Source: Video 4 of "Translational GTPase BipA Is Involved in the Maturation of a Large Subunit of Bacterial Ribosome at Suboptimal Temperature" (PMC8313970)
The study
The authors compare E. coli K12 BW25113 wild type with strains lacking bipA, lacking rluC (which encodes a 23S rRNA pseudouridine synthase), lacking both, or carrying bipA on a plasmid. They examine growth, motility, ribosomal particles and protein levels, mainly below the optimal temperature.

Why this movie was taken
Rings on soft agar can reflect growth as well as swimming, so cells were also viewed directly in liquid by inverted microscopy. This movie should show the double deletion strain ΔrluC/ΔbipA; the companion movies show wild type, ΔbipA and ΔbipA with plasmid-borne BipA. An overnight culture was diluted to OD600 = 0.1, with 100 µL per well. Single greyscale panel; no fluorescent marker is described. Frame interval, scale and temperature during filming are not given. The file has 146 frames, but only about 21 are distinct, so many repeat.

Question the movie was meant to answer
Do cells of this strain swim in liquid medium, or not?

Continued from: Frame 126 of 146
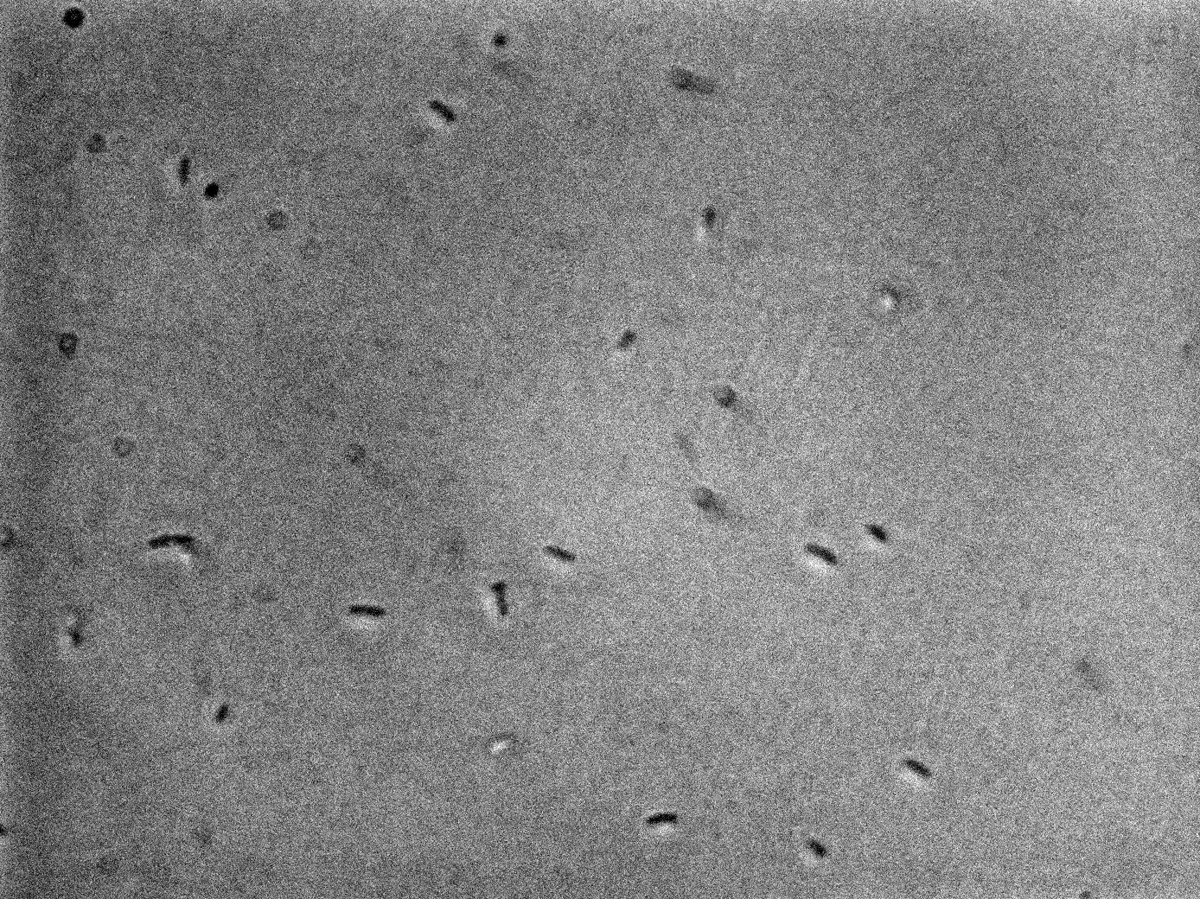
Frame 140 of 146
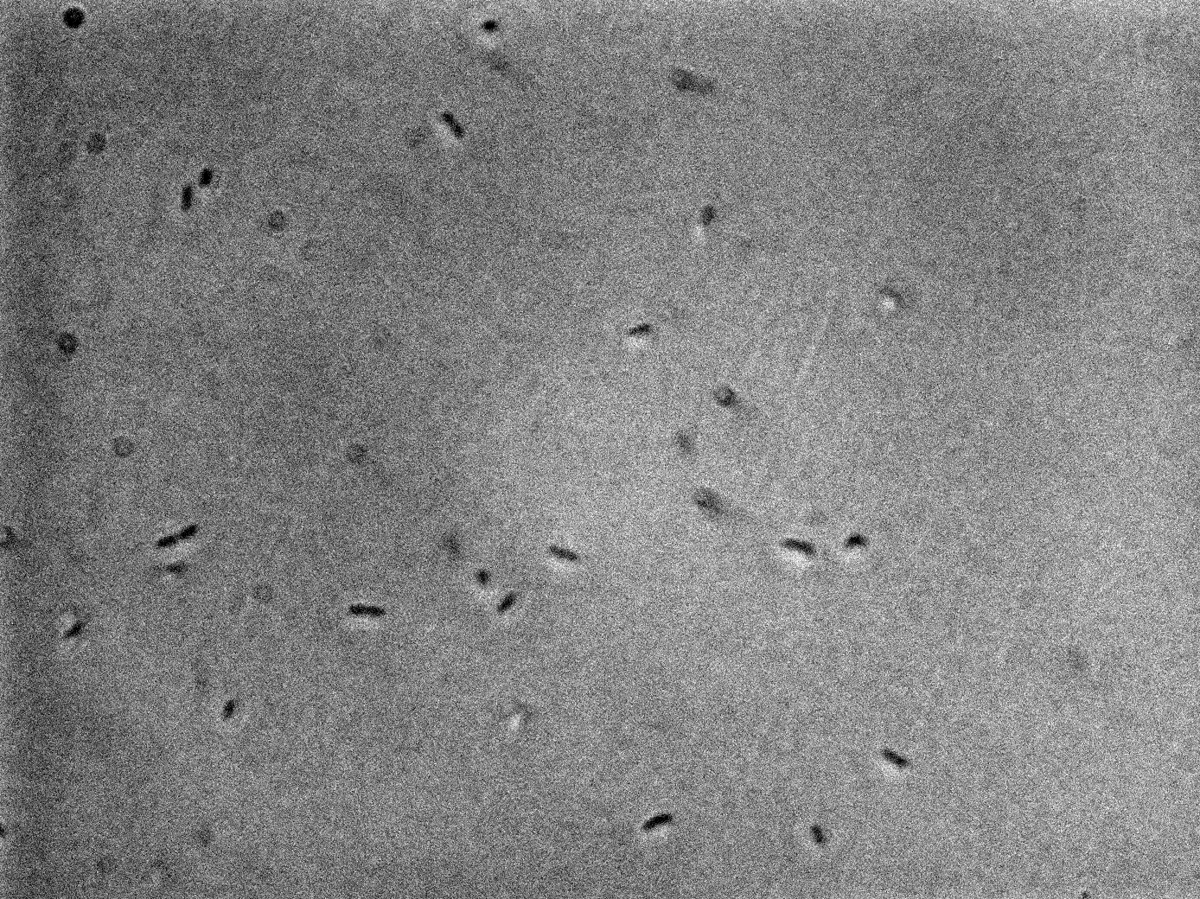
Several cells still propel themselves on their own courses. At right, both rods and the lower-right rod all move left by more than half a body length, so weak local flow could contribute there, but the lower-right rod keeps its long axis within about fifteen degrees of its gently curving path, as self-propulsion predicts. Smooth flow fits poorly at upper left, where one rod runs down along its axis while its close neighbour, having turned round, moves up. The defocused cell that has been climbing from the lower edge also travels about a body length up and right.

The short cell below centre emerges on the far side of the turning rod and separates. They passed, possibly at different depths, and formed no lasting attachment. The turning rod has swung on in the same direction, so the encounter neither freed it nor reversed it. The short lower-left cell has nearly stalled and the left-edge cell reorients in place; a pause, tethering or diffusion could explain either. Two rods remain essentially stuck.

The faint cell that overlapped the end-to-end pair now separates from beneath it, while the pair tilts and stops advancing.

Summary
In E. coli, proton-driven motors turn helical flagella, and bundled filaments push the cell forward. The filaments are unresolved here, so cell paths are the evidence. Between frames 1 and 42, individual cells set off on separate headings. By frame 140, the steadiest travellers had covered about five or six body lengths in similar steps: one upper-edge rod went right and down, a neighbour up and left, the lower-right rod left, and a central rod up and right. Travelling rods mostly pointed along their path, within 30° in nearly nine of ten measurements. Several cells paused and left on a new heading, as after a tumble: the cell below centre around frames 28–35, the lower-left cell around 56–77, and an upper-left cell that turned back around 112–119. The end-to-end pair advanced more slowly. The short cell below centre reached the turning rod around frames 112–126, then passed it by frame 140.

Other cells stayed near one spot. Two rods barely moved, while several pivoted. One turned through roughly three-quarters of a circle by frame 112 without reversing between images, which diffusion is unlikely to produce; a tethered, working motor is the better guess.

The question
Answered for this population: yes, some of these cells very probably swim. Neighbours keep different, persistent courses along their own axes, which neither shared drift nor diffusion readily explains. The strongest example is the upper-edge pair heading past each other. Of 20 sharp cells followed for at least half the images, 11 travelled more than one and a half body lengths and six stayed within half of one.

The movie cannot show how well they swim. Time interval, scale and temperature are missing, flagella are unseen, and weak local flow at right is not fully excluded. The companion movies, with the same 21-image sampling, also contain directed swimmers: 9 of 31 cells in the wild type, 8 of 43 in ΔbipA and 10 of 31 in ΔbipA with plasmid-borne BipA, all moving a similar distance per image if the interval is the same. ΔbipA is therefore not non-motile here. The double mutant's higher share fits restored motility, but one field per strain, different cell density and strain identity by file number keep this tentative. In other work ΔbipA spreads more slowly in soft agar [PMC10157491], which mixes growth with swimming.

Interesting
1. Many paths bend clockwise in this view, including the lower-right rod, the right-hand rods, the lower-left short cell and both upper-edge rods, though three cells turned the other way. Wild-type paths in the companion movie mostly bend the same way. In other work, E. coli circles clockwise near a solid surface seen from above, because body and bundle counter-rotate [PMC13078776]. I am fairly sure of the curvature, less of its cause; image handedness is unknown. Filming at several heights, with known orientation and a paralysed-motor (ΔmotA) control, would test it.

2. Moving and stationary cells coexist in all four strains' movies, so the mixture is not special to this mutant. Patchy flagellar expression, an overnight culture still recovering, or sticking to glass could explain it; the cause is a guess. Flagellin staining, passivated glass and filming after regrowth would separate these.

3. The end-to-end pair travels while changing its bend, and a second pair at the lower edge folds from an open V to nearly a right angle, perhaps as daughters joined at a flexible septum. Confidence in the hinge is moderate: another cell overlapped the first pair only late, and nothing overlapped the second. Membrane dye and faster imaging would show whether the septum is closed and both daughters carry flagella.

